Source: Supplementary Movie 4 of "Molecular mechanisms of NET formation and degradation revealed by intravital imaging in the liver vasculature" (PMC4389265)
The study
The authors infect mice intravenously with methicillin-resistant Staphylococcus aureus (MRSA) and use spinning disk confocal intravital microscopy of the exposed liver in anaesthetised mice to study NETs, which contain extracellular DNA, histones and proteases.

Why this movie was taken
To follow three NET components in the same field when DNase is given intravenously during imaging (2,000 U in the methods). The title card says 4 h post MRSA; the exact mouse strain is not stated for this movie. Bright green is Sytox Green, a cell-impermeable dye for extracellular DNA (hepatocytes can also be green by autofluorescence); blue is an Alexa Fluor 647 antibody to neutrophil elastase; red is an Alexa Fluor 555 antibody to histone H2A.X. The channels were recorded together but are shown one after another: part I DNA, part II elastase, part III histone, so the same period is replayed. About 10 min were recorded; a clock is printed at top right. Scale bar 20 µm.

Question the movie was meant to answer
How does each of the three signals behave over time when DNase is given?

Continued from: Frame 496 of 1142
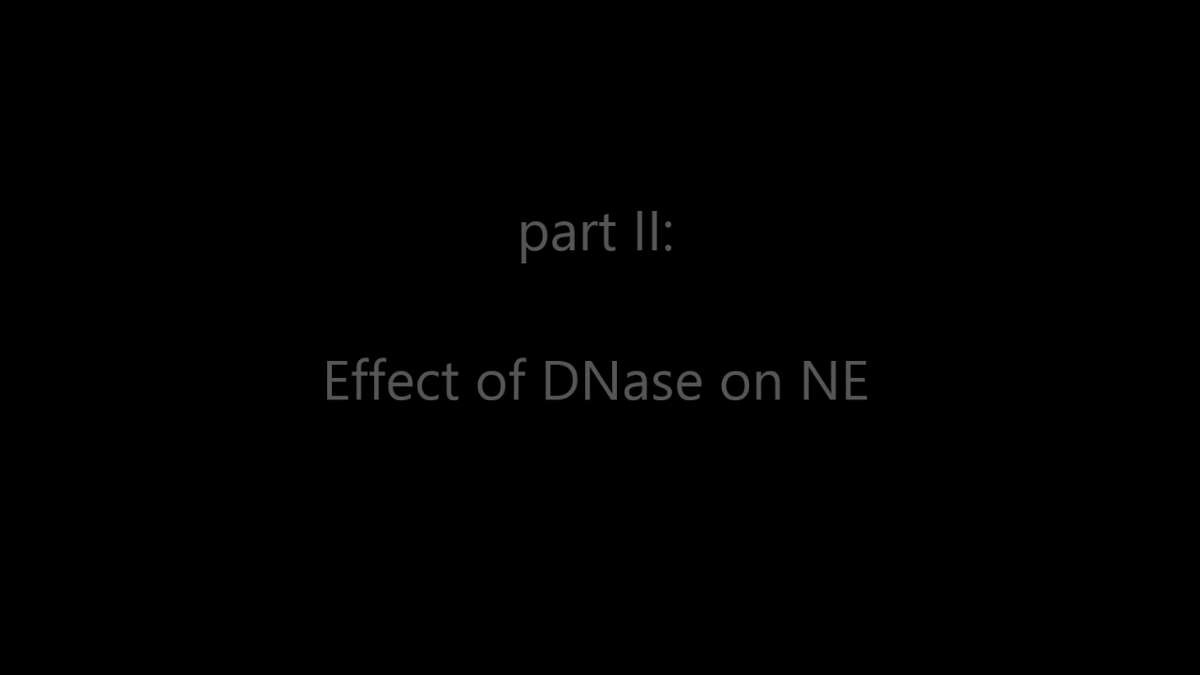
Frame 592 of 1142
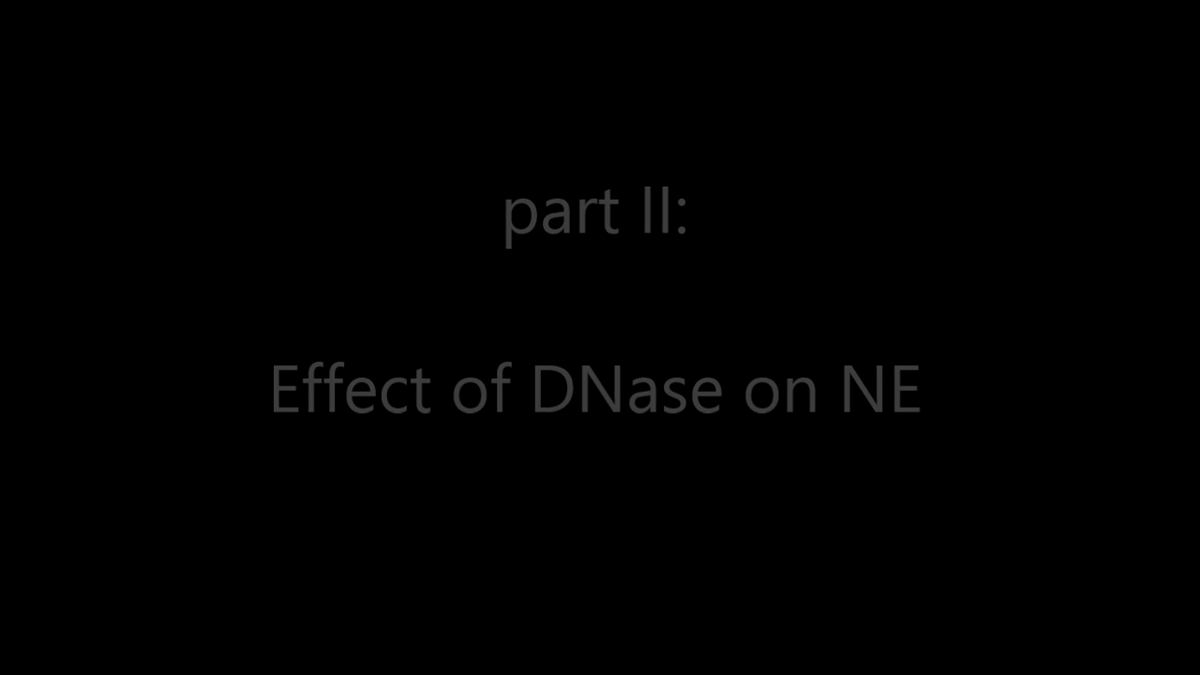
The infected liver stays out of view behind the elastase title card, which fades by the end, so no tissue time has passed and neither release nor retention of elastase can be judged yet.

One point matters for reading what follows. Elastase can be held in two ways that may coexist: on NET DNA, through its positive charge, and on cell or vessel surfaces, where in other work it binds sulfated proteoglycans such as heparan sulfate. DNase should free only the first pool, so a partial loss would be as informative as all or none. Signal that thins along former DNA strands but persists along sinusoid walls would suggest a wall-bound pool. Elastase left there could still injure endothelium, since in other systems surface-bound elastase is partly shielded from plasma inhibitors such as alpha-1 antitrypsin, but this antibody cannot show whether it is active.

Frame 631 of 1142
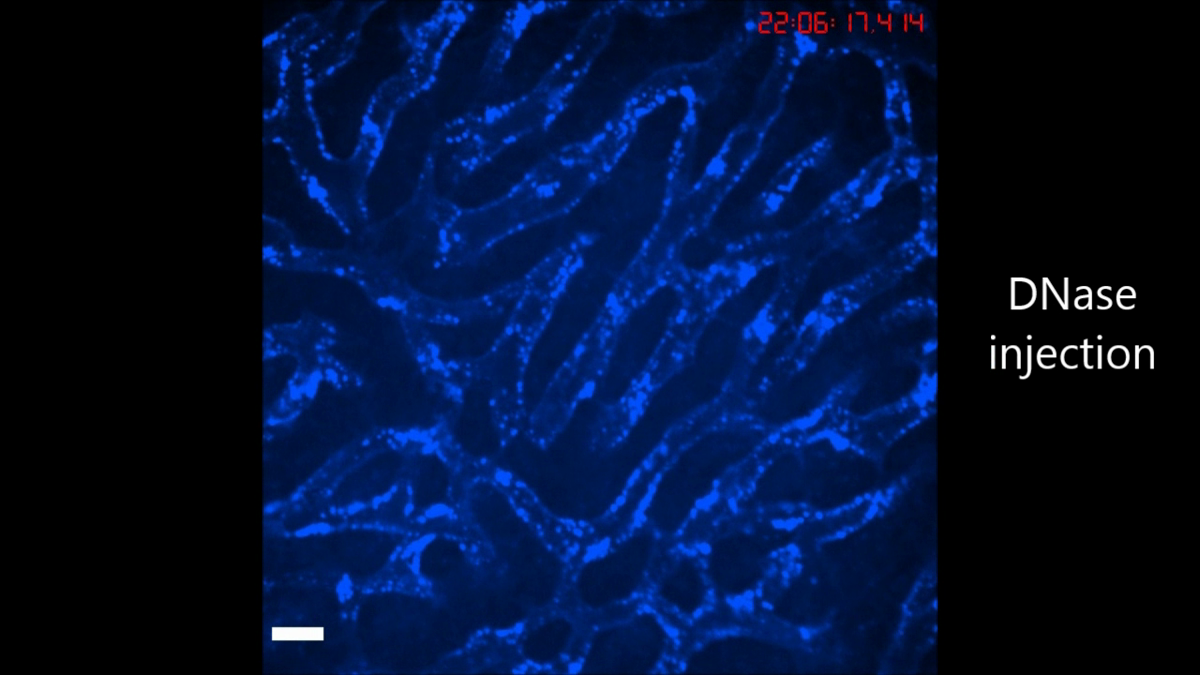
Elastase label stays fixed along the sinusoids through about a minute of baseline and at least the first 18 s after the DNase cue. Its dots and clumps keep their brightness and their places in the tissue, so no abruptly released pool is evident, although much of the DNA loss took minutes and this is too early to test retention.

The label is far more widespread than the few bright DNA deposits: beads line nearly every sinusoid wall, with larger patches between. It is not unrelated to DNA, however. Before DNase, about half of the elastase beads lie within roughly 1 µm of a fine Sytox Green dot, several times more than chance would give. Elastase and DNA therefore share many wall sites, as they would if NET fragments coat the endothelium. Sinusoidal endothelial and Kupffer cells also clear antibody complexes strongly (PMC8795706), so some dots could be label taken up into vesicles, which DNase would not free. The faint haze within lumens may be circulating antibody.

The liver slips sideways by about 1 µm in this period, but the elastase pattern within it is unchanged. No change of depth is therefore evident, which supports reading the early, uneven DNA loss as digestion.

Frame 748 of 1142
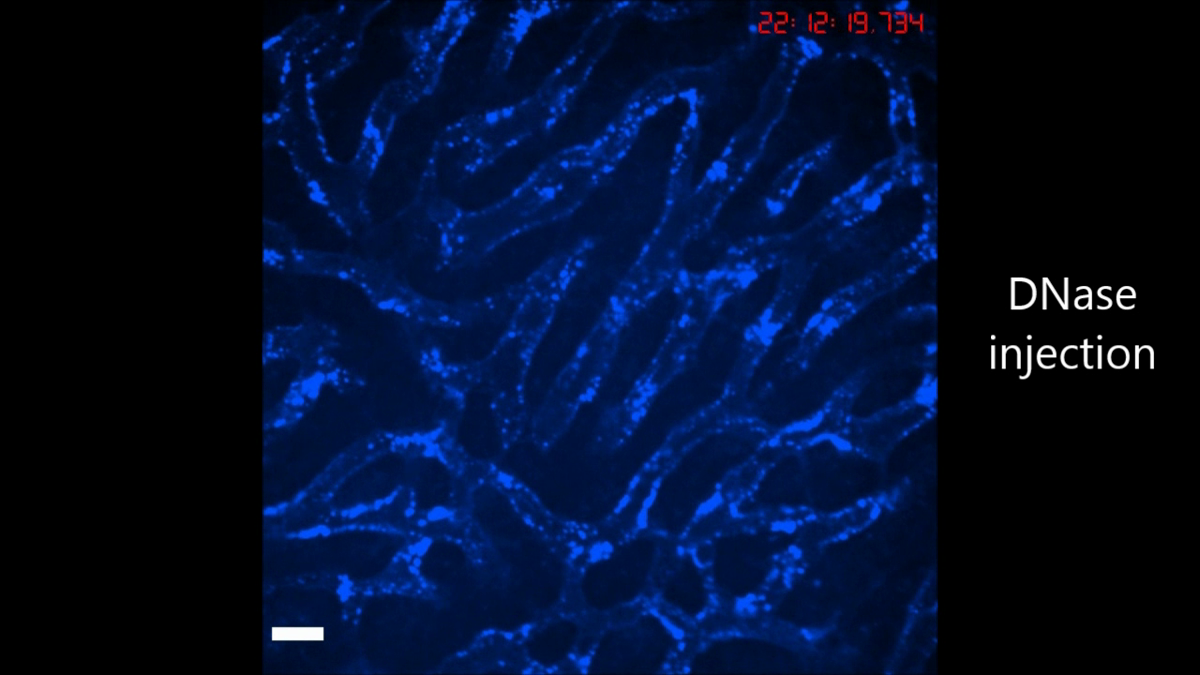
Elastase stays largely in place along the sinusoids for more than six minutes after the DNase cue, the period in which the DNA deposits broke up and mostly faded. The large patches and many wall beads hold their positions, including at the sites of the hooked and large DNA deposits, so most of this label does not depend on DNase-sensitive DNA. Elastase probably binds the endothelial surface directly, although antibody or elastase taken up by lining cells would also persist.

The label does weaken slowly, and a few clumps thin into separate dots. Background within the hepatocyte plates dims steadily by about a fifth over the same minutes, so bleaching or clearing antibody explains much of this; in an infected liver of this study given no DNase, elastase label also lost about a tenth in under four minutes. Some of the rest is focus: elastase at the large DNA site falls by some 40%, then regains most of it in one step at 22:12:19, as the whole pattern moves back toward its baseline form. Released protein could not return like that, whereas an optical plane that drifted and was reset could. The DNA at that site did not come back at the same moment, which strengthens the case that it was digested.

Losing the DNA has thus not removed the protease, though its activity remains unknown.

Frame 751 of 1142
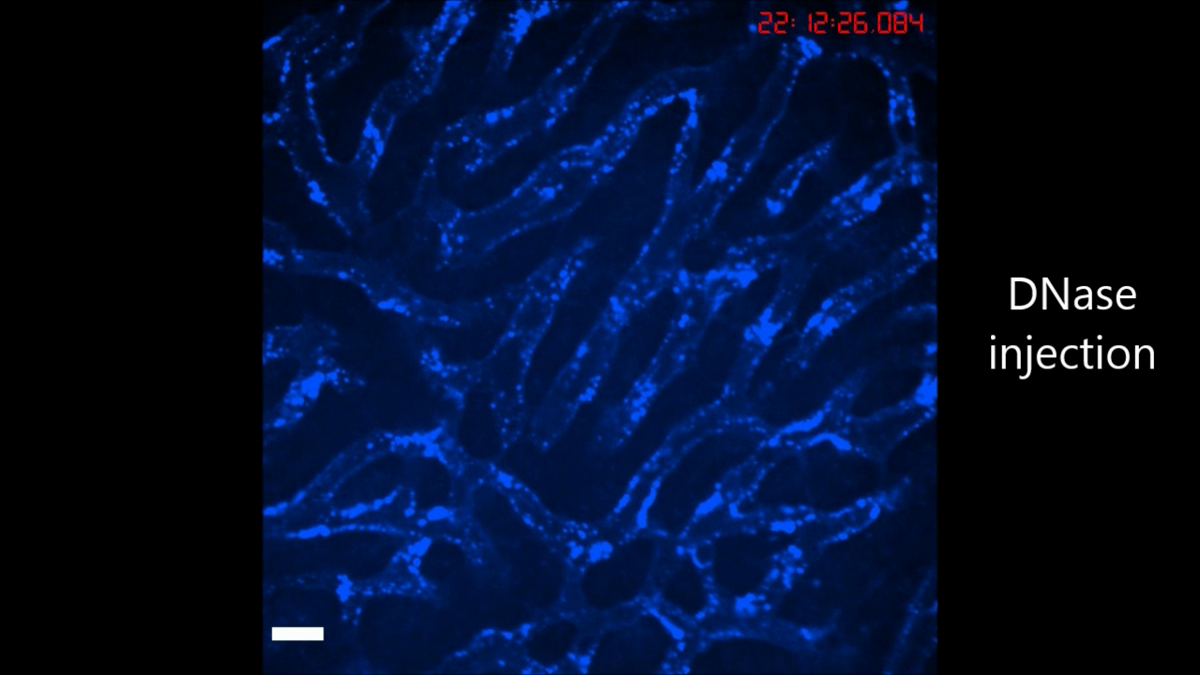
Elastase label does not visibly change over these six seconds, about six and a half minutes after the DNase cue. The large patches, the elongated deposits along sinusoid walls and nearly all the small beads keep their places and shapes, and the slight differences in brightness are no larger than flicker.

Blood in sinusoids typically moves at around 100 µm per second or more, so free particles would leave the field well within this interval. The beads are therefore attached to, or inside, something stationary, even at sites far from any visible DNA deposit. This fits elastase bound to endothelium, but equally label taken up by lining cells. Six seconds is too short to exclude slow detachment or a slowly crawling labelled cell. The stable outlines also suggest that the tissue has settled after the likely depth shift, so any further loss should be easier to interpret.

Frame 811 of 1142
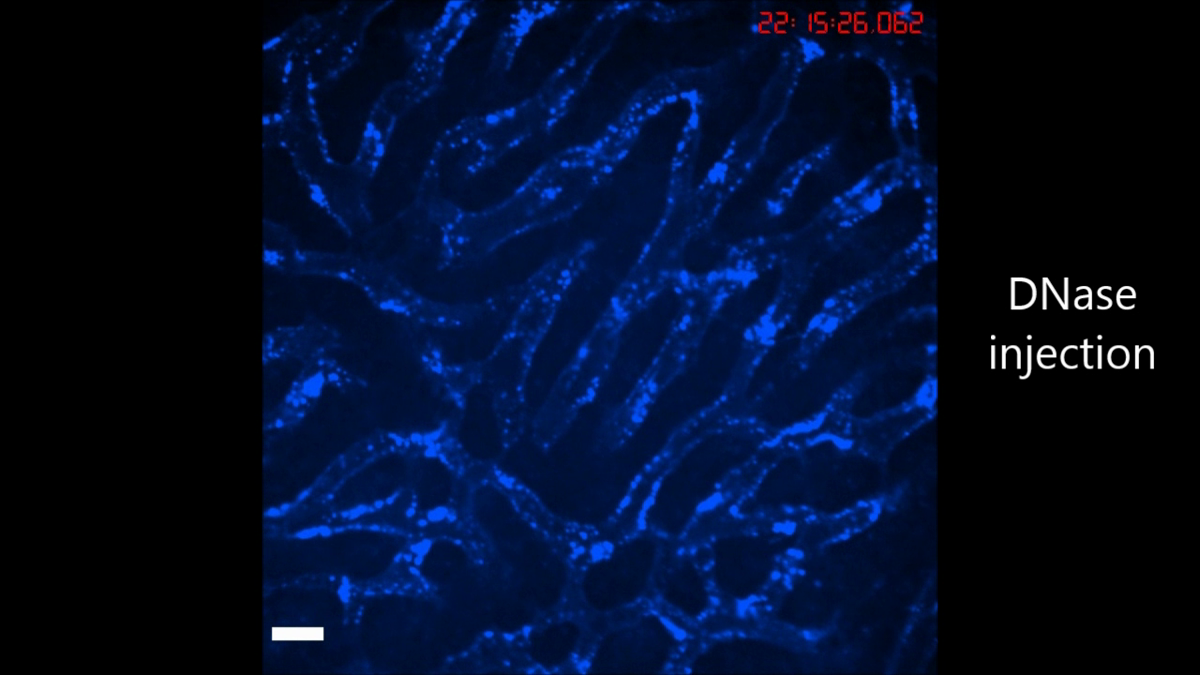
Elastase remains along the sinusoids about nine and a half minutes after the DNase cue, over the same minutes in which the DNA sequence showed the last large remnants breaking up. The large patches, the thick wall-lining streaks and most beads stay at their sites. Where the hooked DNA deposit lay, elastase is about as bright as before DNase, and at the large deposit about two-thirds remains, although under a tenth of the Sytox Green signal there does. Most of this label is therefore held by something DNase does not cut, and binding to the endothelial surface remains a strong candidate.

Gradual changes are small. Overall dimming is only a few per cent, no more than the background loses, so bleaching could account for it. Several patches reshape in place, one elongated cluster resolving into separate dots, but the changes go back and forth: some patches dim and partly recover while others do the opposite. Small shifts in focus explain such reversals most simply. Dots regrouping as vesicles inside a Kupffer or endothelial cell, or label on a lodged neutrophil, cannot be excluded, so the label may still be a mixture of wall-bound and cell-associated elastase.

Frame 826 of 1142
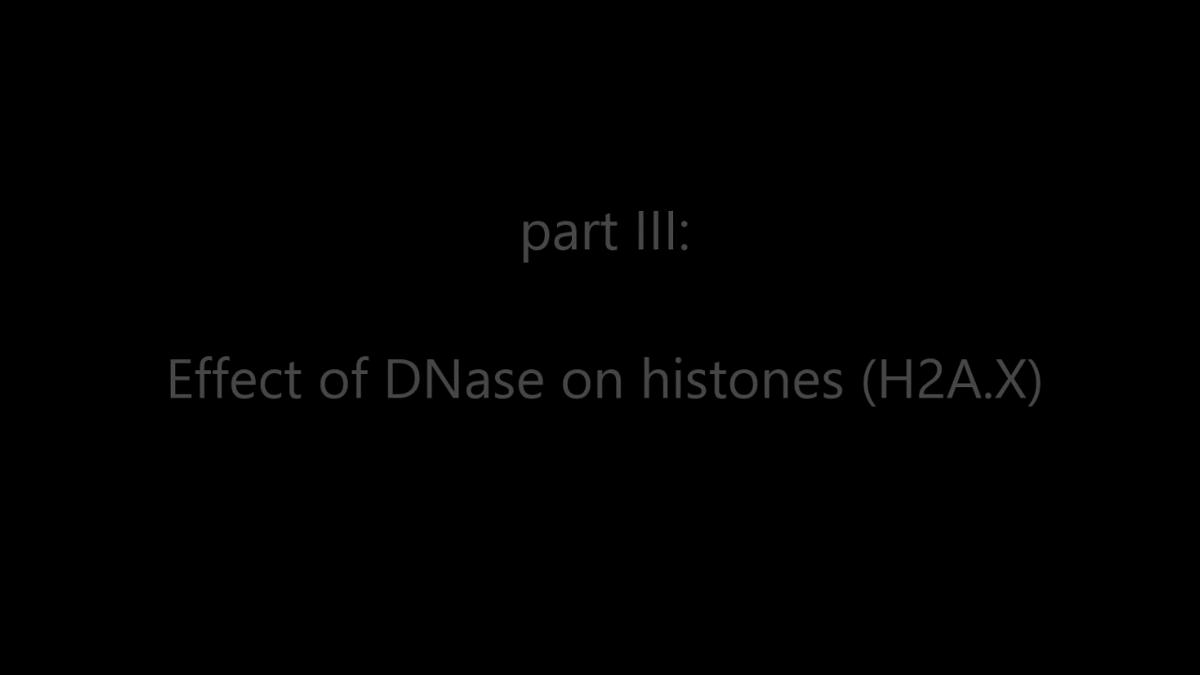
The liver is out of view while a card introduces histone H2A.X, so nothing new can be said about the tissue. The elastase sequence ended with its label still along the sinusoids, and the next should replay the same ten minutes.

Histone is the stricter test of what NETs leave behind. Neutrophils can release elastase by degranulation without making a NET, so the widespread elastase need not all be NET-derived, whereas extracellular H2A.X must come from chromatin, either NETs or dying cells. It is also a core part of the nucleosome: DNase cuts linker DNA first and could free whole nucleosomes, taking histone and DNA away together. If H2A.X instead stays where the hooked deposit's DNA faded, the histone is probably held by something else, such as endothelial heparan sulfate or von Willebrand factor, both of which bind histones in other work. Short nucleosomal DNA too faint for Sytox Green could remain with it.

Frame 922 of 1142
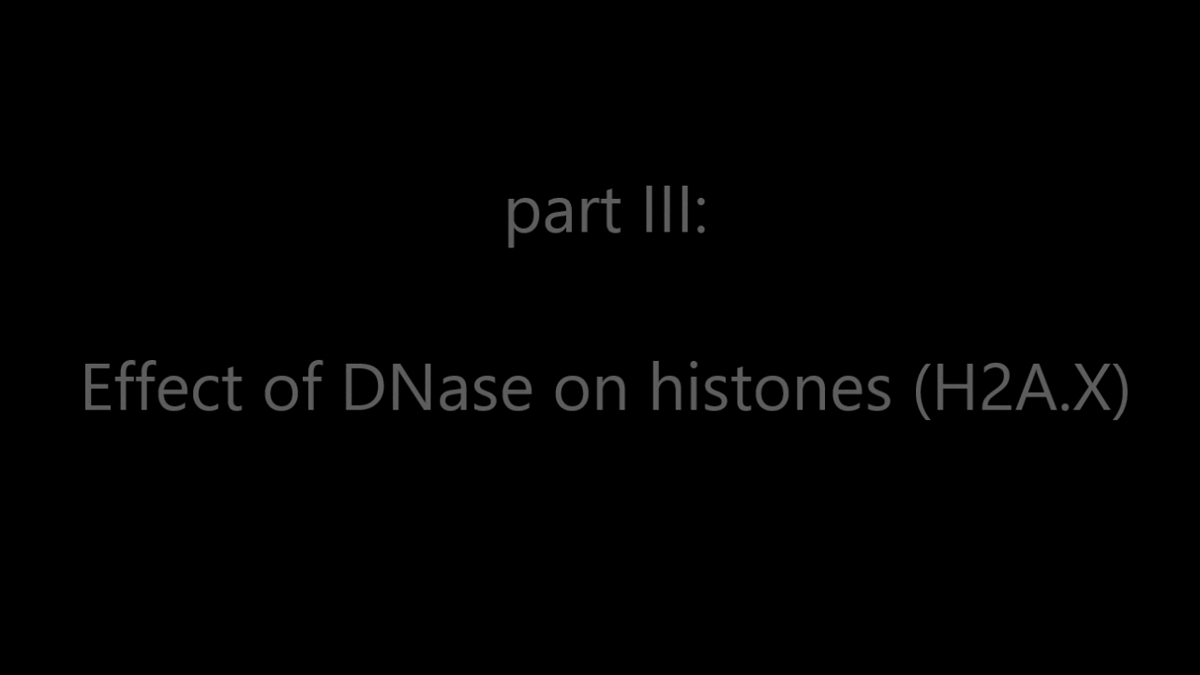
The liver is still hidden behind the histone card, which fades out by the end, so no tissue time has passed and histone retention cannot yet be judged.

Two points will matter for reading H2A.X. First, the antibody sees only exposed histone: DNase could lower the signal by freeing nucleosomes, but could also raise it by stripping away DNA that hides the epitope, so a steady signal might combine loss with unmasking. Second, Kupffer and sinusoidal endothelial cells take up antibodies through Fc receptors. If H2A.X label beads the same wall sites as elastase, that could mean NET proteins deposited together, or both antibodies caught by the same scavenger cells. H2A.X confined to the hooked deposit and other former DNA sites would be harder to explain by general uptake, and its persistence there would point more specifically to retained NET or dead-cell histone.

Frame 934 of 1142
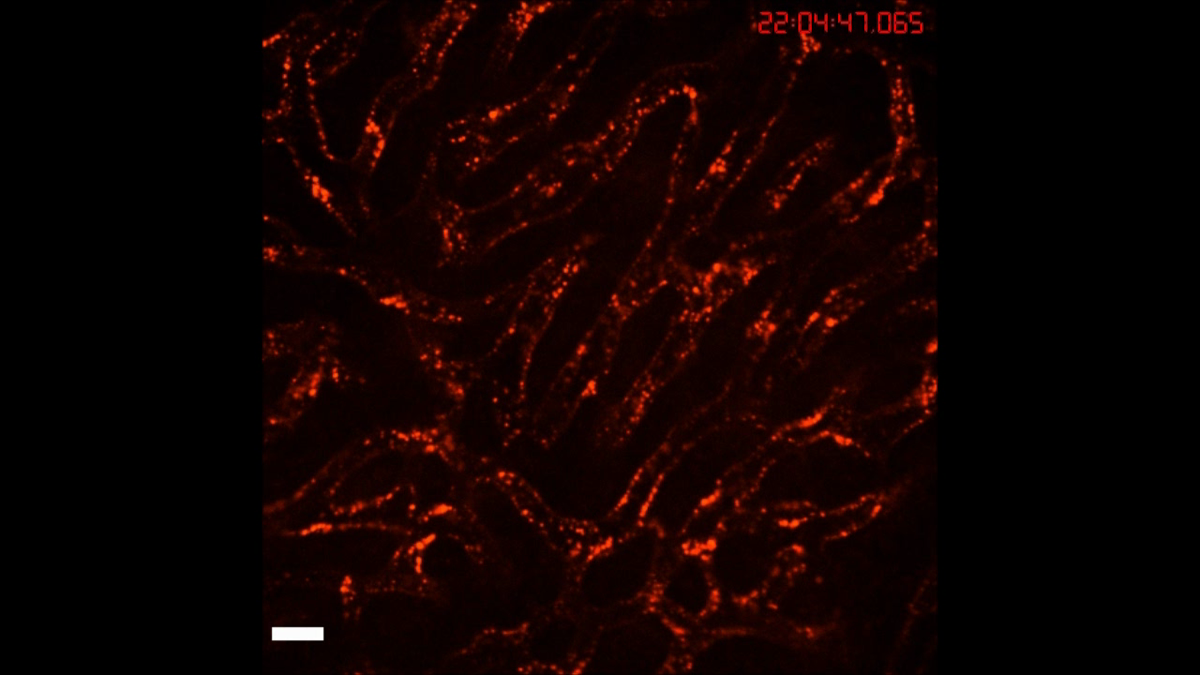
Before DNase arrives, exposed H2A.X is already spread along the sinusoidal lining rather than confined to the few sites of Sytox-bright DNA. This frame returns to baseline, about a minute before the injection. Histone label forms rows of fine beads, often along both walls of a lumen, with brighter clumps up to roughly 10 µm across between them, while hepatocytes stay nearly dark.

The pattern matches that of elastase almost bead for bead: about four in five histone beads have an elastase bead at the same spot. Many of these spots also carried a fine Sytox Green dot before DNase, and the hooked and large DNA deposits hold histone too. DNA, histone and a neutrophil granule protease at one site is what NET fragments stuck to the wall would give. The same coincidence could arise if endothelial or Kupffer cells had taken up NET fragments, or both antibodies, into the same vesicles; leakage of one dye into the other's channel would also make the two proteins look more alike.

Persistence after DNase would therefore show that most of this label does not need visible DNA to hold it, but not that all of it came from NETs. One baseline frame cannot test retention.

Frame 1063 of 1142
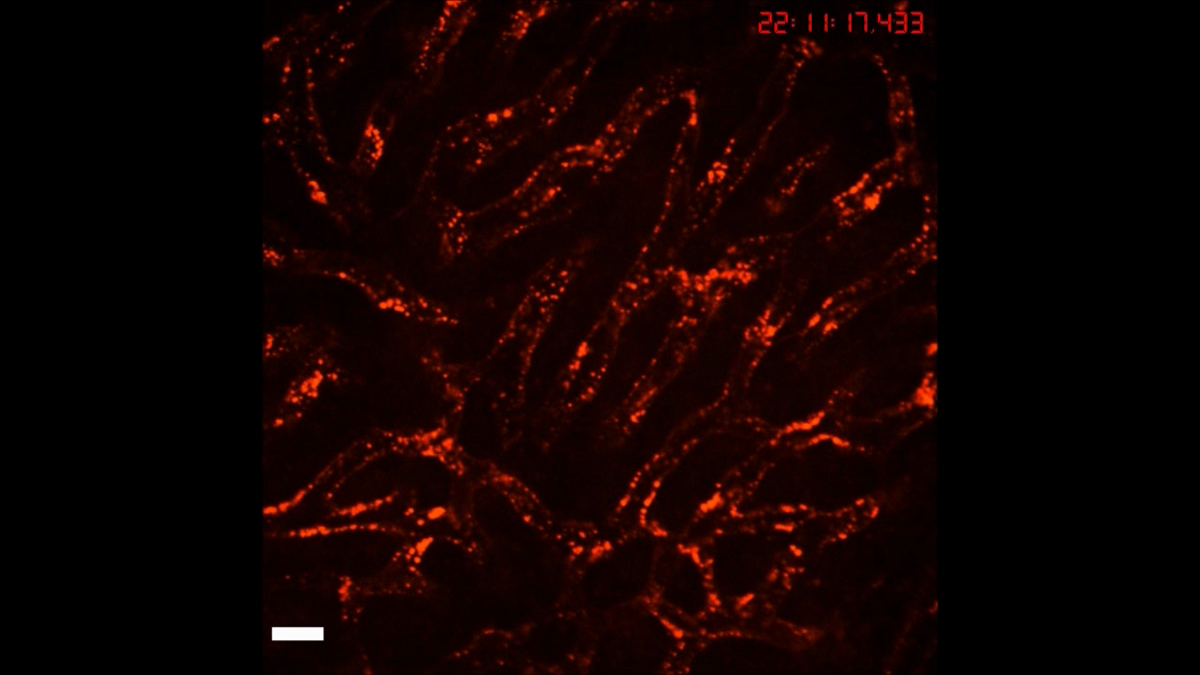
Exposed histone H2A.X stays along the sinusoids for about five and a half minutes after the DNase cue, the period in which most of the Sytox Green deposits faded or broke apart. The beaded wall lining and the large clumps largely keep their sites, with no wave of loss after injection and no general dimming, so most of this label, like elastase, is not held by DNase-sensitive DNA. At the hooked deposit's site the histone label even brightens by about a fifth. Binding to endothelium or retention inside lining cells would both explain the persistence.

Some clumps change gradually. One patch near a sinusoid branch becomes a bright body with beads around it, another at the field's edge becomes denser, and the histone at the large DNA deposit dims by nearly a third. Elastase changed in the same places over the same minutes, and its loss at the large deposit later reversed as the optical plane was reset. Slow focus drift is therefore the likeliest cause, rather than release of histone. Label gathering in vesicles, continued antibody binding, or histone unmasked by DNase could add to the brightening but are not needed to explain it.

